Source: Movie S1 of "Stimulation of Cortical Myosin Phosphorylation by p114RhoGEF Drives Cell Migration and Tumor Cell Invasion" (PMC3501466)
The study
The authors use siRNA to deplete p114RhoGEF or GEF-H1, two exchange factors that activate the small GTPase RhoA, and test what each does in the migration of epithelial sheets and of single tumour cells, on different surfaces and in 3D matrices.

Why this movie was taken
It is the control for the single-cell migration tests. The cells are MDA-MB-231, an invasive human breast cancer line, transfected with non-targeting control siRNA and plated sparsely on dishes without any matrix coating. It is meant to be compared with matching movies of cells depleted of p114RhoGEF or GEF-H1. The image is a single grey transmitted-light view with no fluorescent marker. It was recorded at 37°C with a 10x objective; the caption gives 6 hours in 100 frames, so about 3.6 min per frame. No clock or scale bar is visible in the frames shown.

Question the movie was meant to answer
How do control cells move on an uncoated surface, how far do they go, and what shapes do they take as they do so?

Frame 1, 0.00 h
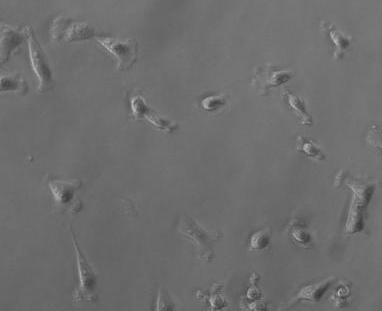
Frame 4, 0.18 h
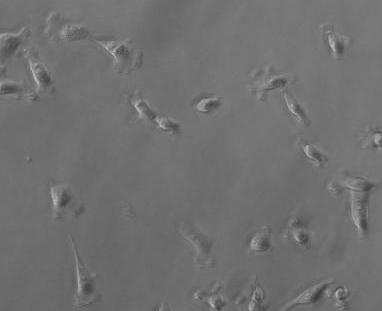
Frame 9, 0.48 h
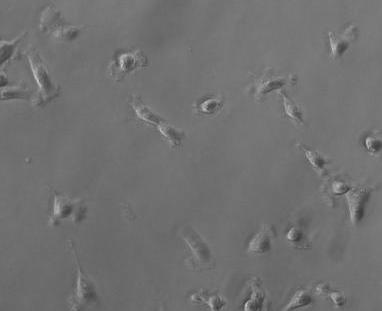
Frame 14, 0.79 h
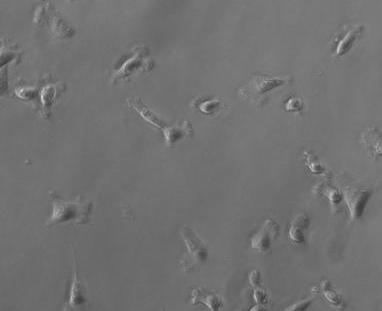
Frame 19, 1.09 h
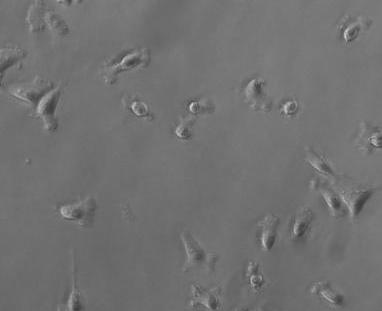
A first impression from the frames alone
A cell polarises toward, reaches and then sits on a faint patch already on the dish. Seen: a faint, immobile, textured patch lies about one to two cell widths from the four-cornered cell from 0.00 h, and is still visible around 2.0-2.5 h. From about 1 h the cell's lamella or side ruffle mostly faces the patch. At 2.73-2.85 h it sends a narrow ruffled arm to about the patch position. It drops its opposite tail by 2.91 h and moves its body there. The patch is then no longer distinguishable, and the notes never mention it. Inference: on an uncoated dish, a local deposit (matrix, a footprint left by an earlier cell, membrane remnants, serum aggregate) may act as an adhesive or phagocytic cue that sets the front. That would make the 'uncoated' surface patchy and partly explain frequent turning. Chance encounter is a real alternative in a single case.

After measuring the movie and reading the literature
Faint patch on dish vanishes at cell contact
In one event, a faint patch that had lain still on the dish for 2.7 hours began to disappear within minutes of a crawling breast cancer cell touching it and its site was blank once the cell moved on, but one case cannot show that the patch attracted the cell or that the cell swallowed it.

What cannot be tested comes first: with one patch, one cell and one contact, in 1 of 3 movies, this material cannot show that deposits steer cells, and no label shows where the material went.

What is seen is narrower. On an uncoated dish a faint, sharp, granular patch of roughly cell-body size lies still for 45 frames (2.7 h). Its texture matches itself in every sampled frame before contact and exceeds the 99.9th percentile of empty background. A control MDA-MB-231 cell closes the 45 px gap and a ruffled arm reaches the patch at frames 45-47. The patch's lower-right part falls from 0.96 of its usual amplitude at frame 45 to 0.14 at 47 and about zero at 50-53, over ground with no visible cell. That box brightens again at 54-58 as cell edge enters it, so the timing is less clean than the outcome. Once the cell moves off, the site stays at background to the end.

Could compression have erased it? Fixed texture even fainter than the patch was compared before and after cells covered it: it returns as well as uncovered texture in S1 (correlation 0.75 against 0.76) and nearly so in S2 and S3, although two overlapping S3 tiles lost amplitude. Out-of-focus smears persist too. The economical inference is that the cell stripped or broke down loose material. Swallowing, dragging and breakdown are not distinguished.

Did the patch draw the cell? The cell's front faced it in 30 of 30 early frames and in 0 of 20 after the site was vacated or nearly so; its front was the steadiest of four trackable cells. Against this, the other three also held one direction in 74-90% of frames without a known target, individual steps were often well off-target, and the event was picked because contact happened. Few empty points at that distance are covered so early (5% by frame 46), but that is no fair test for a chosen event. A chance meeting in a persistent run explains it. The cell also does not settle there; it leaves.

The source paper does not report it: the passages read and Figures 2, 4 and S2 carry no mention, though Figure S2 shows the patch in its control still. The kind of event is known. HT1080 cells protrude toward exosome deposits and take them up a median of 6 min after contact (PMC7190671), and MDA-MB-231 cells clear colloidal gold. What remains new is one unlabelled example of native material lost at contact with one cell on plain plastic.

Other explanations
(1) Attraction by the patch (first reader). The test it needs, many cells and many deposits against random points, CANNOT BE RUN: one usable deposit. For: front proxy faces it 30/30 frames and turns away after the patch is gone; front steadiness is the highest of 4 trackable cells (resultant 0.95 v 0.67, 0.72, 0.80); 5% of empty points 35-50 px from a cell are covered by frame 46, 10% by 60. Against: 3 of 3 other cells, with no known target, also hold their front within 60 deg of their own mean for 74-90% of frames; steps often off-target; event chosen because contact occurred, so 5% is not a fair p value. About 15%.
(2) Chance encounter in a persistent run: fits all of it; 35% of such points are covered by frame 100. About 85% for the approach; compatible with removal.
(3) Compression drops texture after uncovering: tested, came out against; that fixed texture may belong to the optics, which still tests the codec. About 3%.
(4) Optical blemish or out-of-plane debris: against, sharp texture and loss with contact; blurred smears persist to the end. About 3%.
(5) Spontaneous detachment coinciding with contact: about 4%.
(6) Living cell fragment fusing with the cell: frozen texture argues against; about 5%.
(7) Front proxy is shading: no bias along x in other cells (mean unit x 0.00), but bias along y (-0.40), which weakens the 'turns away upward' reading.

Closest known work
PMC7190671 (opened in passages), nearest: HT1080 cells extend leading edges toward and over exosome deposits, migrate along them, and internalise deposits 1-20 min after filopodial contact (median 6 min). Same: protrude, contact, deposit lost in minutes. Differs: labelled exosomes, other cell line, many events. Left as new: only one unlabelled, cell-body-sized native patch lost at contact with one MDA-MB-231 cell.
PMC9091308 (opened): MCF10CA cells leave hyaluronan-coated vesicle trails that followers use; no patch removal in passages read.
PMC8257581 (opened): MDCK cells leave fibronectin/laminin footprints and polarise toward visited ground; different cells, patterned lines.
PMC9023195 (opened): review; migrasomes left behind can be taken up by other cells; MDA-MB-231 listed.
PMC6834317 (opened): phagokinetic assay, MDA-MB-231 clear colloidal gold from their path; artificial particles.
PMC3791455 (abstract only): macrophages lift surface-bound bacteria; different cell and target.

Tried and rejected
Repeated or spliced frames: none seen in S1 (adjacent-frame differences 1.95-2.55). Drift: present, corrected. Blemish/out-of-plane debris: rejected. Compression loss: control run, came out against it, except two S3 tiles. Steadiness of other cells' fronts: run, n=3 others, partly favours attraction (focal cell steadiest) but shows persistence is usual. Search for other deposits: looser setting gave many background hits; stricter setting found the patch in frames 1-39 and no later hit at its site, with other hits mostly smears or background, so no second event. A check tested almost no area in S3 frames 61-79 (0.08; S3 has glitched bands near frame 60), so that window is no evidence of absence. A faint spot trailing the cell at frames 90-100 might be carried debris; too weak to use. S4-S6 (3D, 5x) not opened: no bare substrate.

